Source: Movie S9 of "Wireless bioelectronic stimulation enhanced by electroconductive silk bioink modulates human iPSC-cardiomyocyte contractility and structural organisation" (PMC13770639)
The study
The authors make a printable, electrically conductive hydrogel from silk fibroin and the conducting polymer PEDOT:PSS, culture cardiomyocytes derived from human iPSCs (line SFCi55) on its surface, and test wireless electrical stimulation (WES) delivered through the dish bottom without electrodes touching the medium.

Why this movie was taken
It is one of four day 8 films comparing two hydrogels, with and without WES. The printed label 'SF6PP26 + WES' means 6 wt% silk with 0.26 wt% PEDOT:PSS, the higher-PEDOT gel, with stimulation (10 kHz carrier in 5 ms bursts, 2 bursts per second). It is not stated whether WES was on during filming. Single-panel bright-field view, 4X, no fluorescent marker; the hydrogel ink is described as dark blue/black. Nothing in the field is labelled as cells or gel. Acquired at 15 frames per second; playback speed is not stated, and there is no clock or scale bar. The 'VEED' mark is a video-editor watermark.

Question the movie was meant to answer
Is there contraction-related motion in this culture, and if so where, how large and with what timing?

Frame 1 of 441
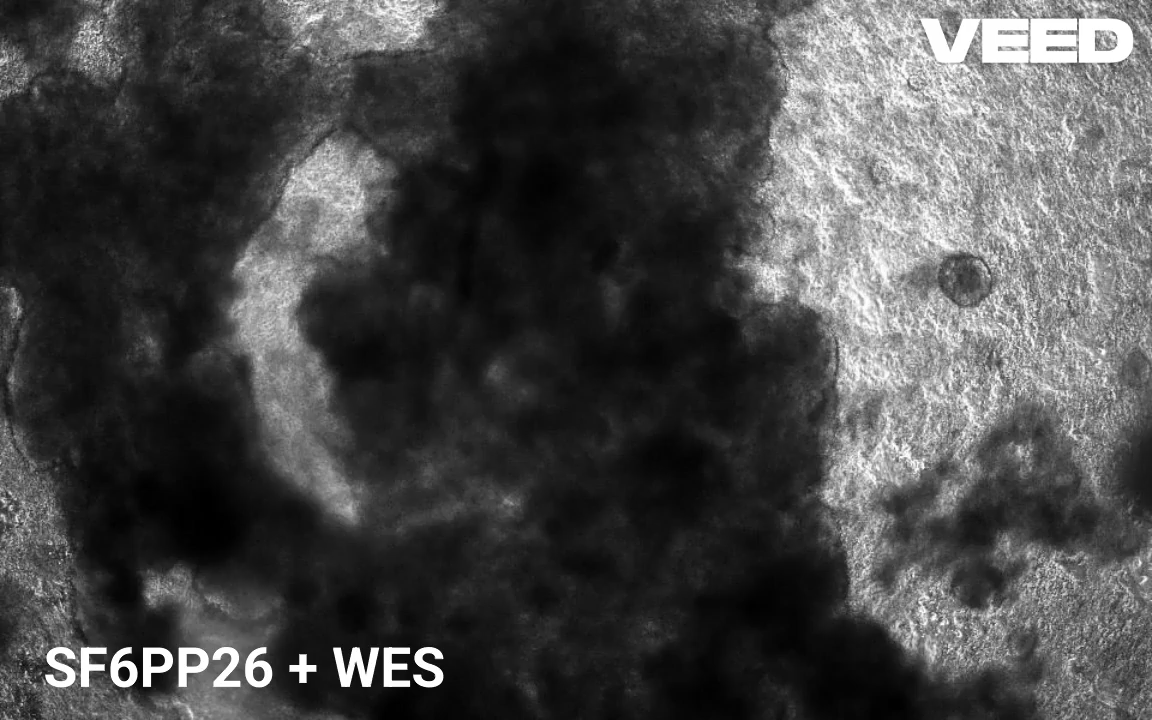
Human iPSC-derived cardiomyocytes at day 8 on the conductive silk gel are the working part of this system. In such cells generally, an action potential opens L-type calcium channels, the sarcoplasmic reticulum releases more calcium, and actin-myosin sarcomeres shorten, then relax as calcium is pumped away. Gap junctions pass excitation between neighbours, so a connected sheet can beat together, often spontaneously. PEDOT:PSS is meant to give the gel electrical conductivity, while silk fibroin provides the soft support that contracting cells must deform.

The film asks whether this culture contracts, where, how strongly and in what rhythm. Two beats per second would match the stimulation bursts, but a matching rate alone would not prove pacing, since WES may have been off.

The culture is patchy: broad, nearly opaque masses with ragged edges border a translucent, finely textured area that carries a compact rounded body and smaller dark clumps. The opaque material is probably PEDOT-rich gel, though thick cell aggregates could also block light; the textured area could be a cell layer, thinner gel or both. The rounded body may be a cell cluster. Individual cardiomyocytes and sarcomeres are not resolved, and one still cannot show beating, so contractile state is unknown. Local, repeated, reversible displacement would reveal it; uniform drift would not.

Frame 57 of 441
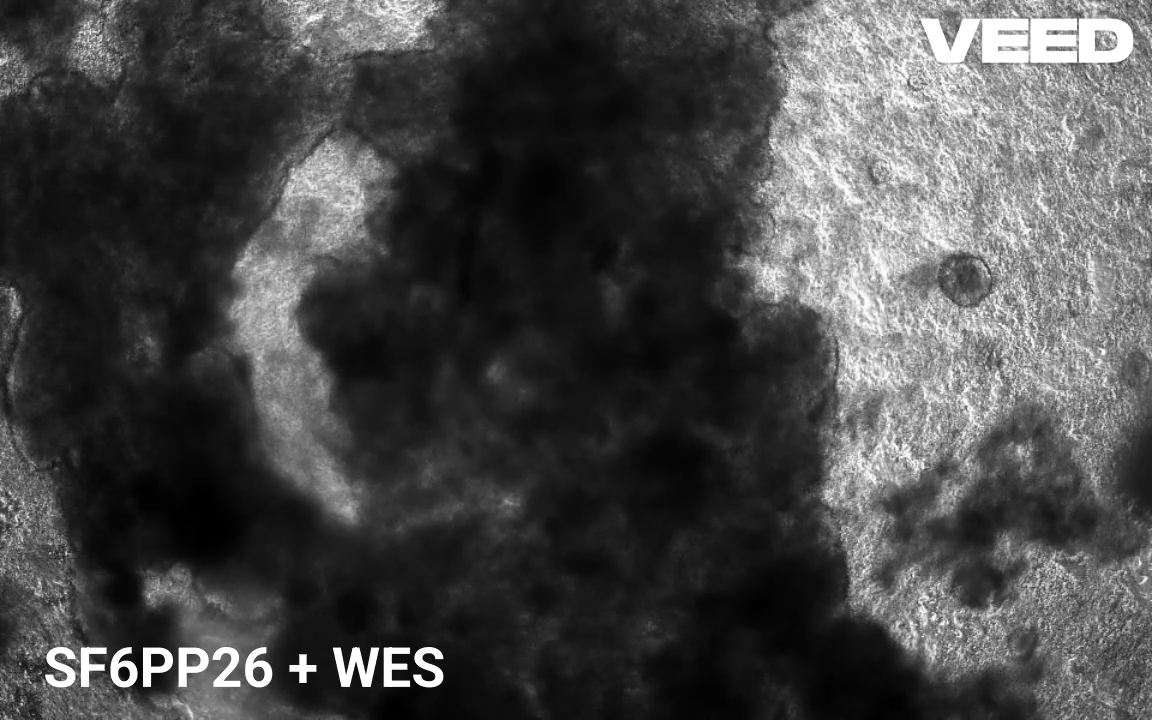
The culture is mechanically at rest throughout this interval. The rounded body shifts by less than 1% of its width, the edge of the neighbouring opaque mass does not pull in or spring back, and the small dark clumps keep their spacing. No brief twitch of the whole area appears between these moments either.

This does not show that the cardiomyocytes are electrically silent or dead. Excitation and calcium cycling are invisible without a reporter, and weak or immature sarcomeres, sparse cells, or force absorbed by the gel could leave displacement below what 4X resolves. The opaque masses could also hide small local beats.

The film holds each camera image for four or five frames. If each new image is one exposure at 15 per second, this rest lasts only about 0.9 s, nearly two WES burst periods but shorter than the pause between many spontaneous beats. Rhythm and any pacing by WES therefore remain undetermined.

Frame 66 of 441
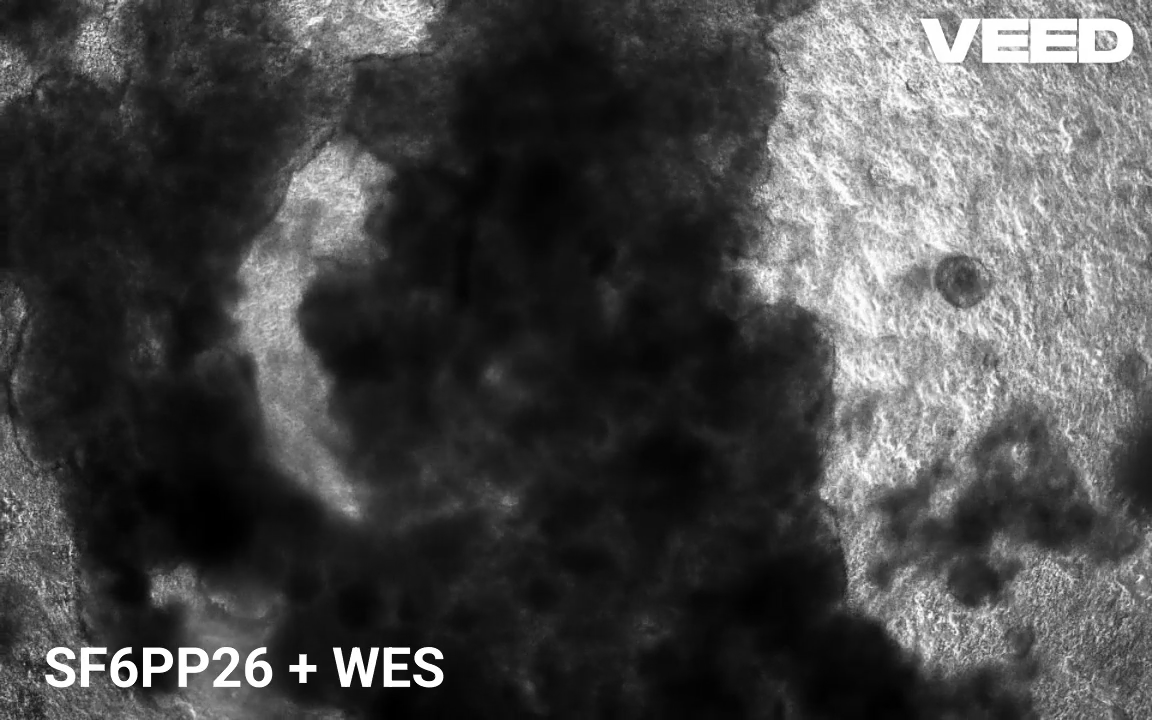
The culture now appears to contract: cardiomyocytes are probably shortening together and pulling their surroundings inward. The textured layer, rounded body and dark clumps all shift toward the opaque mass, and the mass's own edge retreats with them. On the opposite side the outer edge of the translucent gap moves the other way while the inner edge hardly moves, so the gap narrows. This convergence rules out simple stage drift. The layer also loses its fine grain and becomes streaked and brighter near the mass, which suggests movement in depth.

Only two new camera images cover the pull; the body has made about a third of its final shift in the first and about 85% in the second. At 15 images per second that is roughly 0.1 to 0.2 s, which suits calcium-triggered sarcomere shortening and not slow gel creep. The body moves with its surroundings and with little deformation, so it is probably being carried. Relaxation is not yet visible, so rhythm and pacing by WES remain open.

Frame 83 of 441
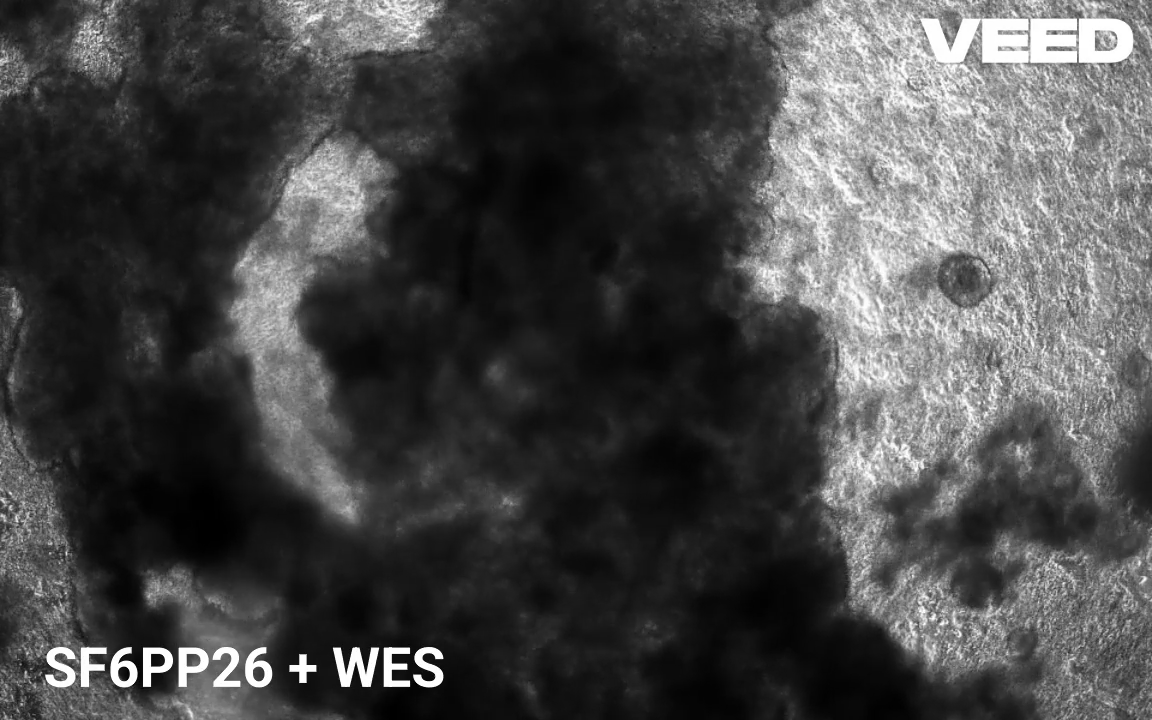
The culture reaches the peak of its pull and then relaxes, which supports reading it as a heartbeat-like contraction. The rounded body first edges a little further toward the opaque mass, to about a tenth of its own width. From the next camera image it moves back, with the dark clumps and the edge of the mass, and by the end about 90% of the sideways shift is undone. The outer edge of the far gap returns the opposite way and the gap widens again. Fine grain comes back more slowly than position, so some movement in depth remains.

Probably SERCA and the sodium-calcium exchanger are clearing calcium, cross-bridges are detaching, and the stretched gel and cell layer are recoiling. None of these is imaged directly.

There is no sustained hold: the peak lasts about one image, and peak and release together take under 0.3 s at 15 images per second. That is shorter than one 0.5 s burst period, so a single cycle cannot yet settle pacing.

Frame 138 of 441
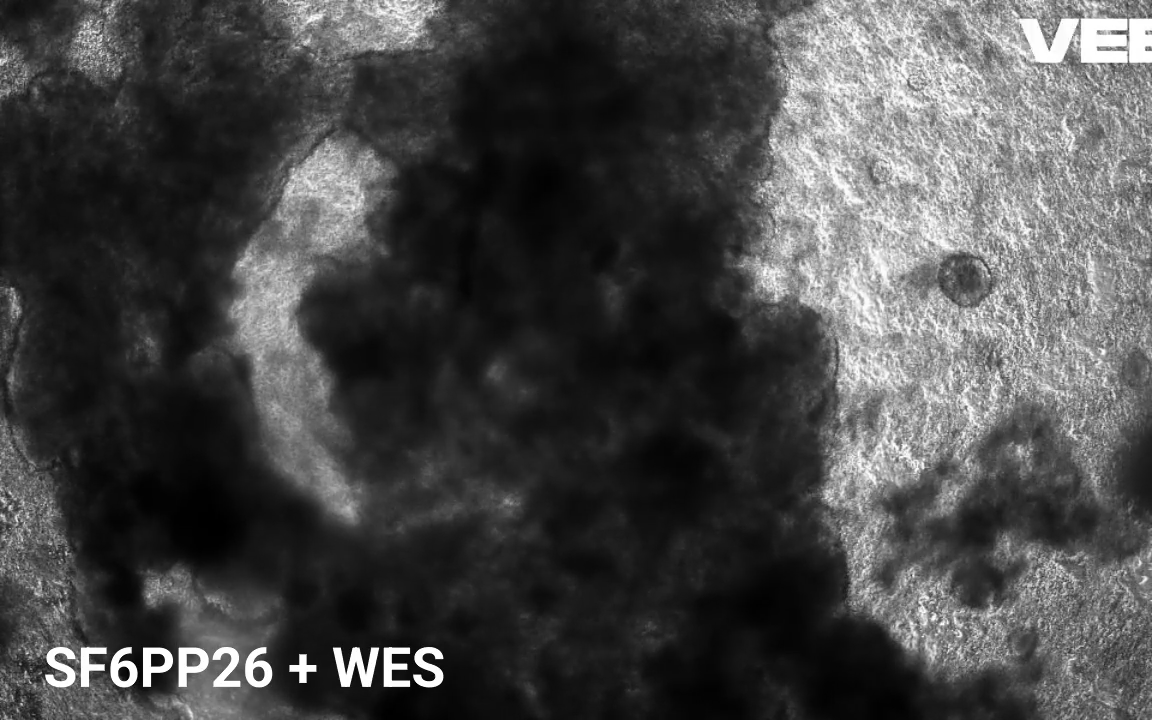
The culture finishes relaxing and then stays mechanically quiet, probably in a diastole-like rest between beats. The last tenth of the rounded body's sideways shift disappears early on, while the textured layer takes longer to regain its fine grain, so it probably settles in depth after it has recoiled. The body then holds its position, the dark clumps keep their spacing and the gap keeps its width. Streaks beside the mass persist at rest, so they are standing relief in the layer or gel.

The interval lasts about 0.9 s at 15 images per second, and about 1.2 s separates the last pull's onset from now. Probably calcium is low and few cross-bridges are attached while pacemaker-like cells slowly depolarise toward threshold, but none of this is imaged.

More than two burst periods have passed since that onset without another pull, so the visible motion does not follow a 2 Hz rhythm. If WES was on, it was not driving a comparable contraction with each burst; if off, this is slower spontaneous activity.

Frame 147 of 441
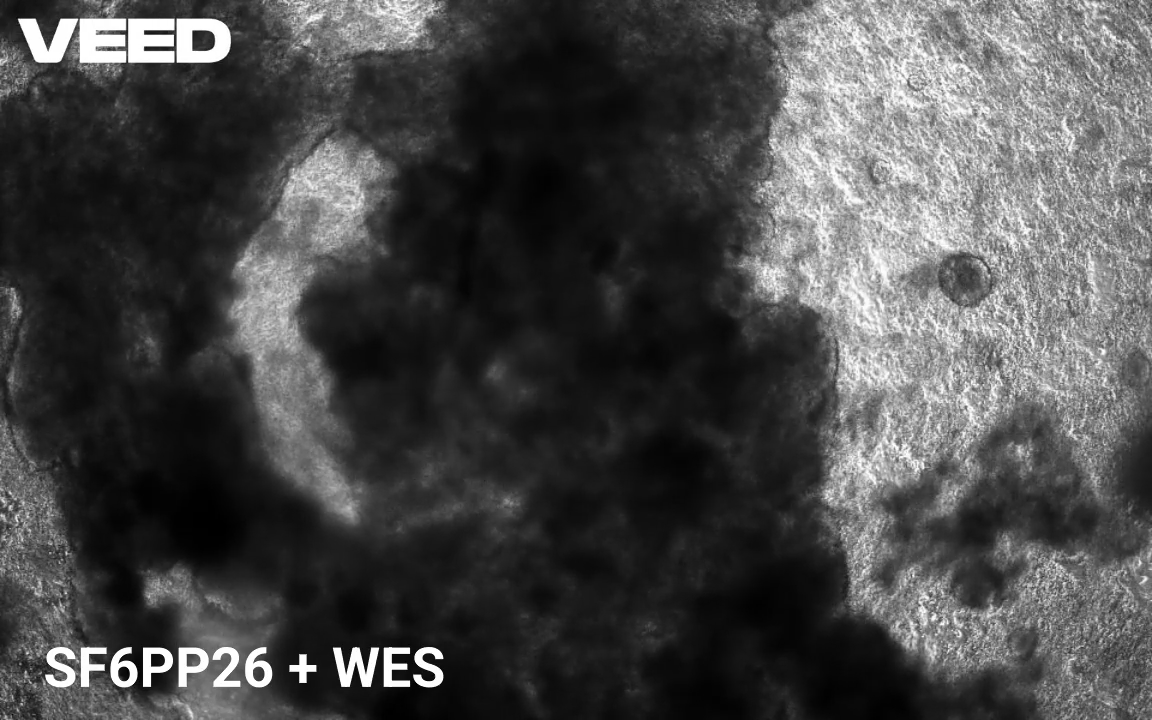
The culture stays at rest, with no new contraction. The rounded body keeps its place beside the opaque mass, and the translucent gap on the other side, which narrowed with the earlier pull, now holds the same edges and width throughout. The cardiomyocytes are therefore probably still in their diastole-like phase, with too few cross-bridges attached to deform the layer or gel visibly, although calcium and voltage are not imaged.

The interval is very short, about 0.14 s at 15 images per second, so by itself it covers only part of one 0.5 s burst period and says little about pacing. It does extend the quiet: the last pull began about 1.3 s ago, and a beat for every burst would by now have shown at least two more pulls. Beating too small to move the layer, or hidden within the opaque material, remains possible.

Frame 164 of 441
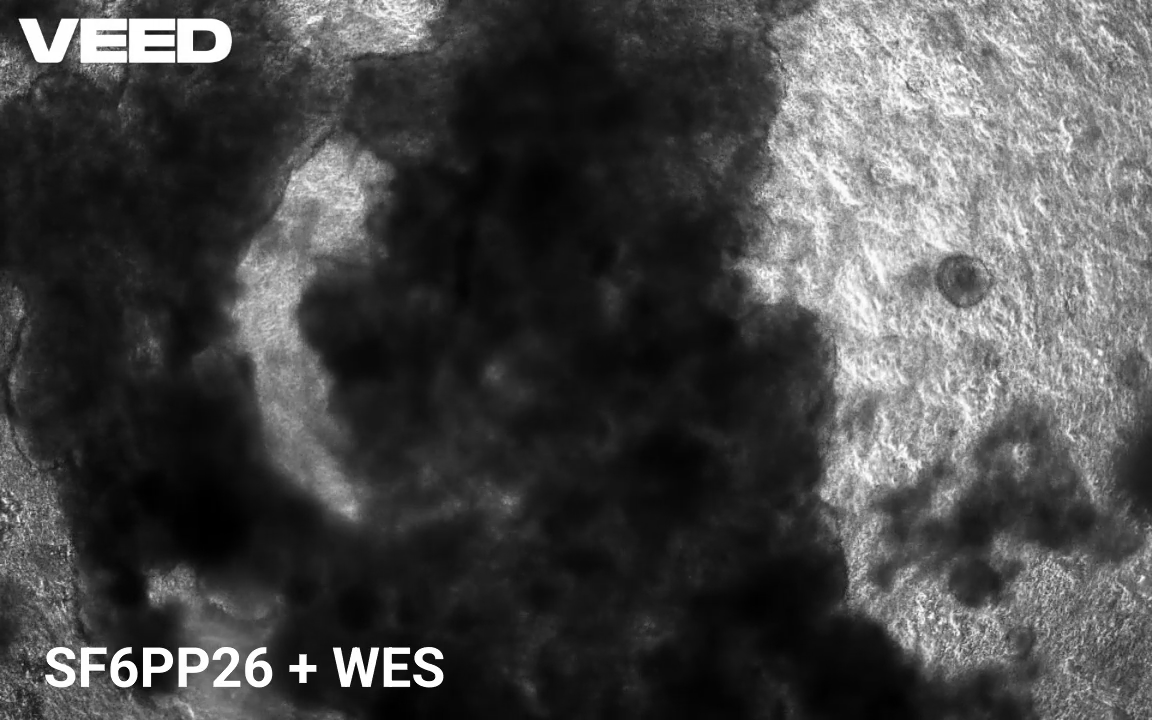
The culture contracts again, and this second pull repeats the first closely enough to make recurrent cardiomyocyte beating the best explanation. The layer is still at first, then three successive camera images carry the rounded body toward the opaque mass, again to about a tenth of its width. The outer edge of the far gap moves in to meet it while the gap's inner edge stays nearly still, so the tissue is converging and not drifting. The body's rim and fine features in the layer blur, suggesting movement in depth. By the last image the body has already come back by more than a third, so relaxation has begun without a sustained hold.

Probably a propagated action potential has triggered calcium release across coupled cells, with calcium removal following quickly. The source may lie in or under the opaque mass, which itself shortens.

The two onsets are about 21 camera images apart, or 1.4 s at 15 per second, near 43 beats per minute. That rules out one visible beat per 2 Hz burst; slower spontaneous pacemaking is likelier, though one interval cannot establish regularity.

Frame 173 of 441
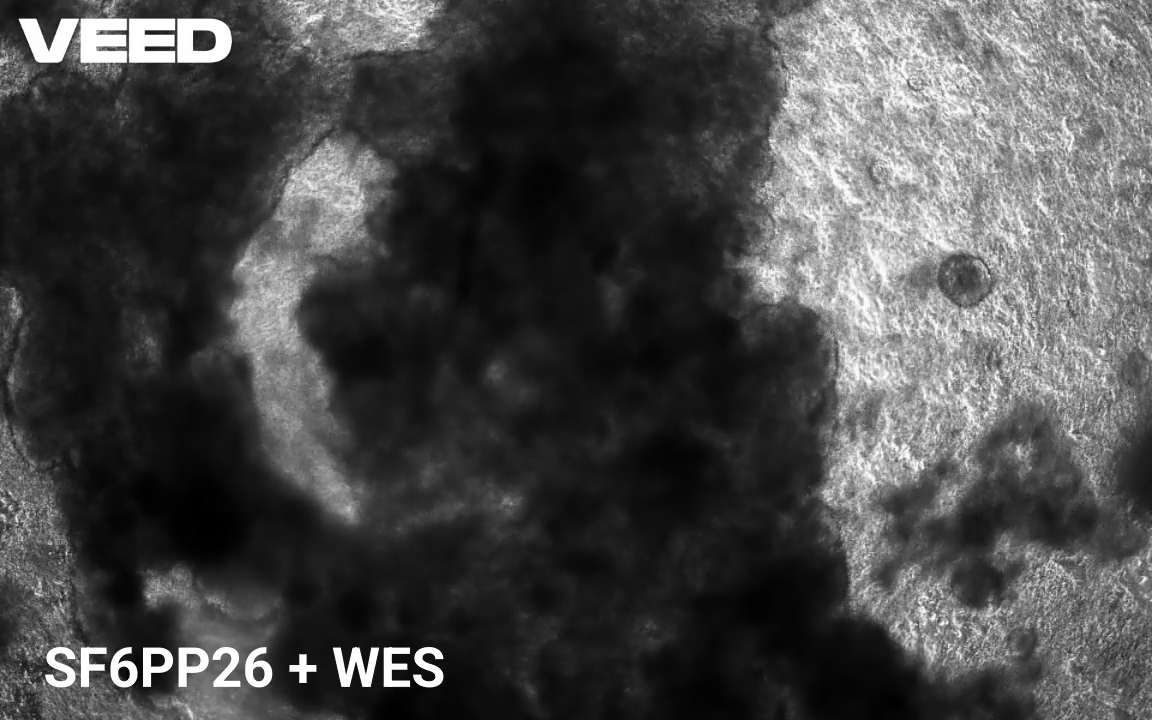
The culture relaxes quickly from its second beat. The rounded body, the dark clumps and the edge of the opaque mass move back together, so that by the end only about a tenth of the body's sideways shift remains. The outer edge of the far gap returns the opposite way over the same images, so the convergence is reversing and the whole field is not drifting. The body's rim and the layer's grain sharpen too, but are still well short of their resting state, so settling in depth lags behind the sideways recoil.

Half of the peak shift is lost over roughly two camera images, so release is only slightly slower than the pull. Calcium removal and cross-bridge detachment usually outlast activation in cardiomyocytes, while the slower return of focus could equally reflect recoil of a soft, viscous gel. The interval lasts about 0.14 s at 15 images per second, too short to test for another burst response, and no new pull interrupts the release.

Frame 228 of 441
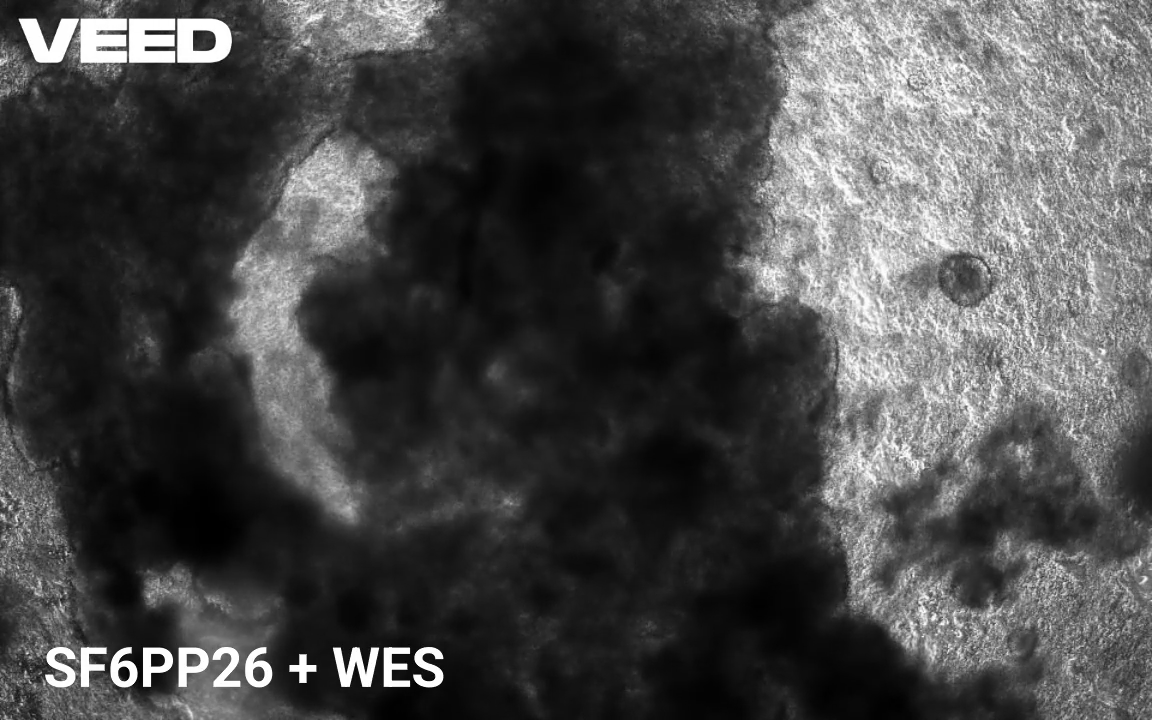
The culture finishes its second beat and returns to the same diastole-like rest. The last small sideways shift of the rounded body is gone within a few camera images, while the textured layer goes on regaining fine grain for longer, again as if it settles in depth last. The body then holds its place and rim sharpness, the dark clumps keep their spacing, and the gap on the far side of the opaque mass keeps its width. The streaks beside the mass remain, as expected of standing relief.

Returning to the same position after two beats, within about 1% of the body's width, means the layer and gel recoil elastically, with no measurable lasting creep. Probably calcium is low and pacemaker-like cells are drifting toward threshold, though neither is imaged.

About 1.2 s has passed since the second onset at 15 images per second, much as after the first. More than two burst periods brought no comparable pull. If the roughly 1.4 s interval is regular, another beat is due within about 0.2 s.

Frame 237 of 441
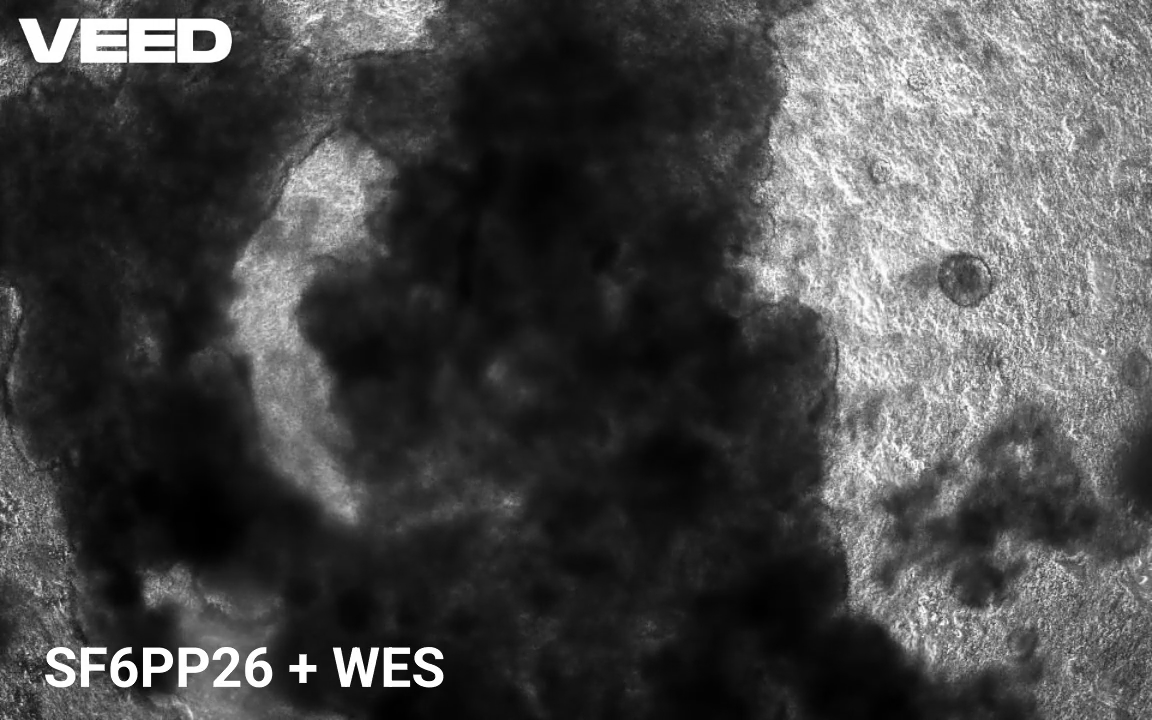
The culture is still in its diastole-like rest, and no third beat has begun. The rounded body keeps a sharp rim and its distance from the opaque mass, the dark clumps hold their spacing, and the gap on the far side keeps its edges. None of the blurring or streaking that opened the second beat has appeared.

The interval lasts only about 0.14 s at 15 images per second, a fraction of one 2 Hz burst period. The second onset is now about 1.3 s back, just short of the single beat-to-beat interval measured so far, about 1.4 s. A third beat is therefore due about now and is not overdue, and this quiet neither confirms nor breaks a regular rhythm. Pacemaker-like cells are probably nearing threshold, but a slow depolarisation would leave no mechanical trace until calcium release engages cross-bridges.

